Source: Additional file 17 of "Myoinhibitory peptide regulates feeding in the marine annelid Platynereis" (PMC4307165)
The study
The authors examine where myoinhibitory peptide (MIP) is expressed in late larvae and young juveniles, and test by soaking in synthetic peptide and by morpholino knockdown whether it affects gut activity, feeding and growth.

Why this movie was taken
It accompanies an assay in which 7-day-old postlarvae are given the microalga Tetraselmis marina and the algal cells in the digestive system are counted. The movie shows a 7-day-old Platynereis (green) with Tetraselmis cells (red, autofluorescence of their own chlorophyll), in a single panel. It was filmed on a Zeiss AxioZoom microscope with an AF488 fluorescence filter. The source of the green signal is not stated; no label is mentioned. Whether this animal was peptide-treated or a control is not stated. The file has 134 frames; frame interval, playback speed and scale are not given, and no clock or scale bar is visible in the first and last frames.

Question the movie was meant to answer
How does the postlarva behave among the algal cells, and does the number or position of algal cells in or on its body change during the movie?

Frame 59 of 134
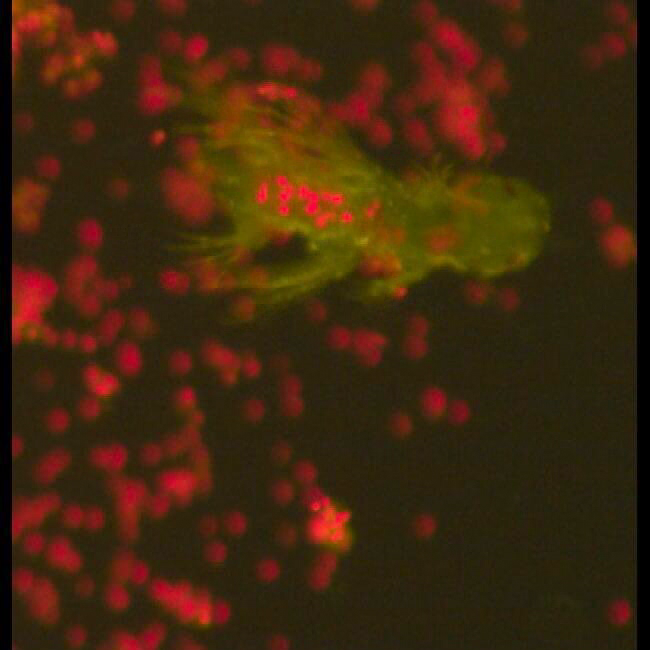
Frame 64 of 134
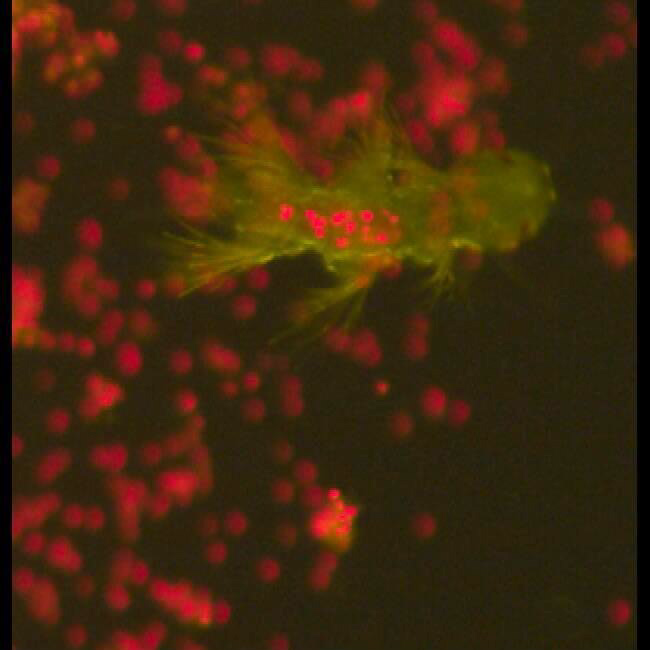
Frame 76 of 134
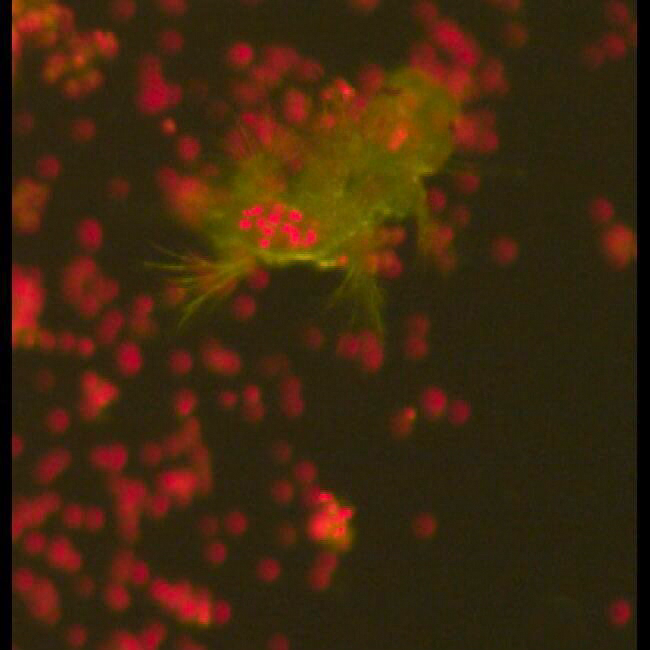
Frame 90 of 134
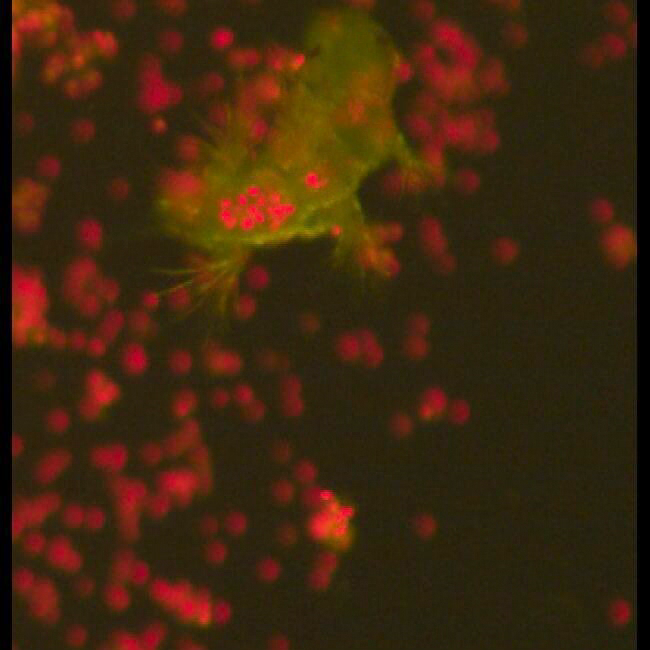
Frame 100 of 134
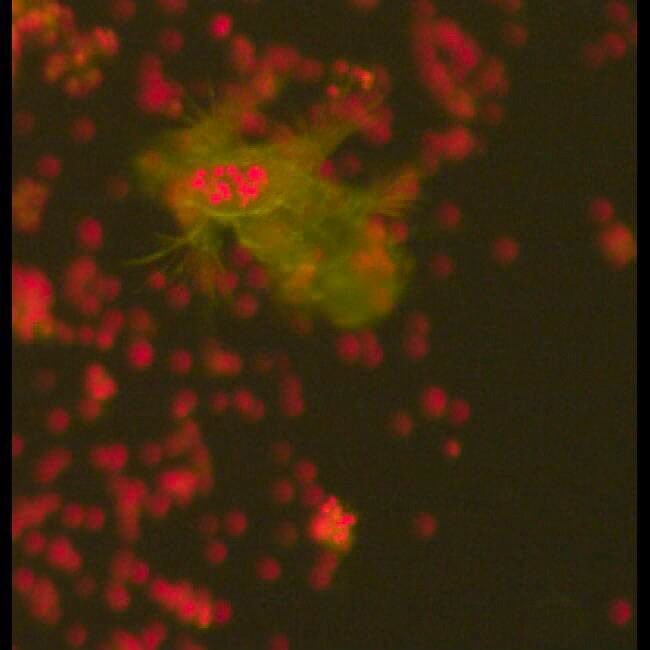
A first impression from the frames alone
The pharynx seems to hold a file of algae, shift it back and forth, then release cells singly. In the frames, a narrow sharp chlorophyll streak appears at eye level, slides tailward, moves back headward, persists for about ten frames, then gives way to single spots nearer the midgut. Established: annelid pharynges are muscular and slit-like. Inference: the pharynx may collect several cells as a bolus and meter them through a gate at the foregut-midgut boundary, rather than swallowing each cell at once. This would make meal size depend on a holding step that a neuropeptide could tune. No cell was followed through the mouth or into the midgut.

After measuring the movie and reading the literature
Worm holds a row of algae in its throat
In one week-old marine worm, a short row of algae seems to wait in the throat region for about eleven movie frames, moving forward and back once, and then most of it disappears within one frame, though whether it went into the gut all at once could not be proved.

What is missing comes first. No algal cell was followed through the mouth or into the midgut, there is one focal plane and no frame interval, and my test for entry into the gut proved unspecific. The case is one event in one animal.

In frames 72-82 a narrow red streak lies on the head midline behind the eyes. It is real: the field is static and unspliced, the streak is red without a green rise, and it turns with the head while outside algae stay still. It is about 20-26 pixels long and one cell wide, and reaches 32 pixels at 81-82 after a second spot trails in behind it. Midgut cells are about 8 pixels across, so I infer two to four cells. The dark oval around it matches the position of the pharynx bulb and its slit in the paper's movies. Holding in the pharynx is likely, about 75%.

Between frames 74 and 78 the file moves headward about 25-40 pixels and back, against two hand-placed landmarks. The bulb in the calcium movie moves by a similar share of head width (by eye), so a protracting pharynx could carry it. The dark oval does not clearly move at 76, and a swap with a second blob is possible.

At 82-83 the streak's excess red falls about four-fold and two single-cell spots remain. The midgut patch steps up by 339 pixels in the same frame, the largest of 25 steps, and all 13 later frames exceed all 13 earlier ones. But the gain is only partly kept, the bright core is back at its old level by 85, and at 37-38 the patch rebounds by 346 pixels, as two other cells vanish, with no net gain. Midgut counts do not clearly rise. Bulk swallowing is therefore about 45%; one-by-one metering, about 20%, is weakly supported; passing out of view, about 30%, remains open.

Of four candidate passages, one shows the forward-back shift. No other movie contains algae.

The paper reports pharynx extension, swallowing muscles, a sphincter and cells eaten, but not transit. Nematodes also concentrate food in the foregut before passing it on. What remains new is a single view of algae held in this pharynx region. Gating and MIP are untested. High-speed three-dimensional filming with sparse algae, counting cells per swallow, would decide.

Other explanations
For the release: 1) single-cell metering through a gate (first reader), about 20%. For: single spots at 83-87, and the paper reports a sphincter. Against: most signal goes in one frame, and no spot was linked into the midgut. 2) Body roll or focus removes the file from view, about 30%. For: blurred blob at 84, head sharpness falls 1.30 to 1.13 (also expected if the streak left), midgut gain not specific. Against: small spots stay sharp, static background and midgut sharpness unchanged. The remainder is other or mixed.
For the shift: a swap of one file for another at 75-76, about 20%: a second blob lies at (414,125) in 74; area is unchanged in 73-76 (145, 152, 143, 146 px), which argues against it. Sliding within a still pharynx, about 25%.
For the holding: algae outside the body or seen through the head, about 10-15%; against it are midline position, sharpness and co-movement. Jaw autofluorescence, under 3%: no green rise and it vanishes.

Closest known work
Nearest: PMC4307165 (source, opened): same animal and movie, pharynx extension, sphincter, ingestion counts; differs in that no file, hold or release of cells is described. PMC3027123 (opened, passages): Platynereis staging; pharynx muscle basket, algae eaten by late nectochaetes, food visible in the gut; no transit. PMC6499512 (opened, passages): C. elegans pumping concentrates bacteria in the anterior isthmus before infrequent peristalsis moves them on; same collect-then-pass logic, different phylum and organ. PMC13241245 (not opened): Glycera pharynx anatomy by micro-CT. What is left as new: one live view of a file of algae held in a nereid postlarval pharynx region. Searches found no report of it, but they match titles and abstracts only and cover older annelid work poorly.

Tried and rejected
Midgut cell counts: 9-12, overlapping, no clear rise. Midgut patch area as proof of entry: not specific, since frames 36-38 give -276 and +346 px with no net gain. Quiet-stretch SD of 57 as null: too favourable; 91 over the other 24 steps of 70-95. Bright-core sum: not raised at 83-88 as a whole, rises only from 90. Dwell time in seconds: no frame interval. Splices or drift: none. Background defocus at 82-83: none. Linking spots at 84-91: ambiguous.

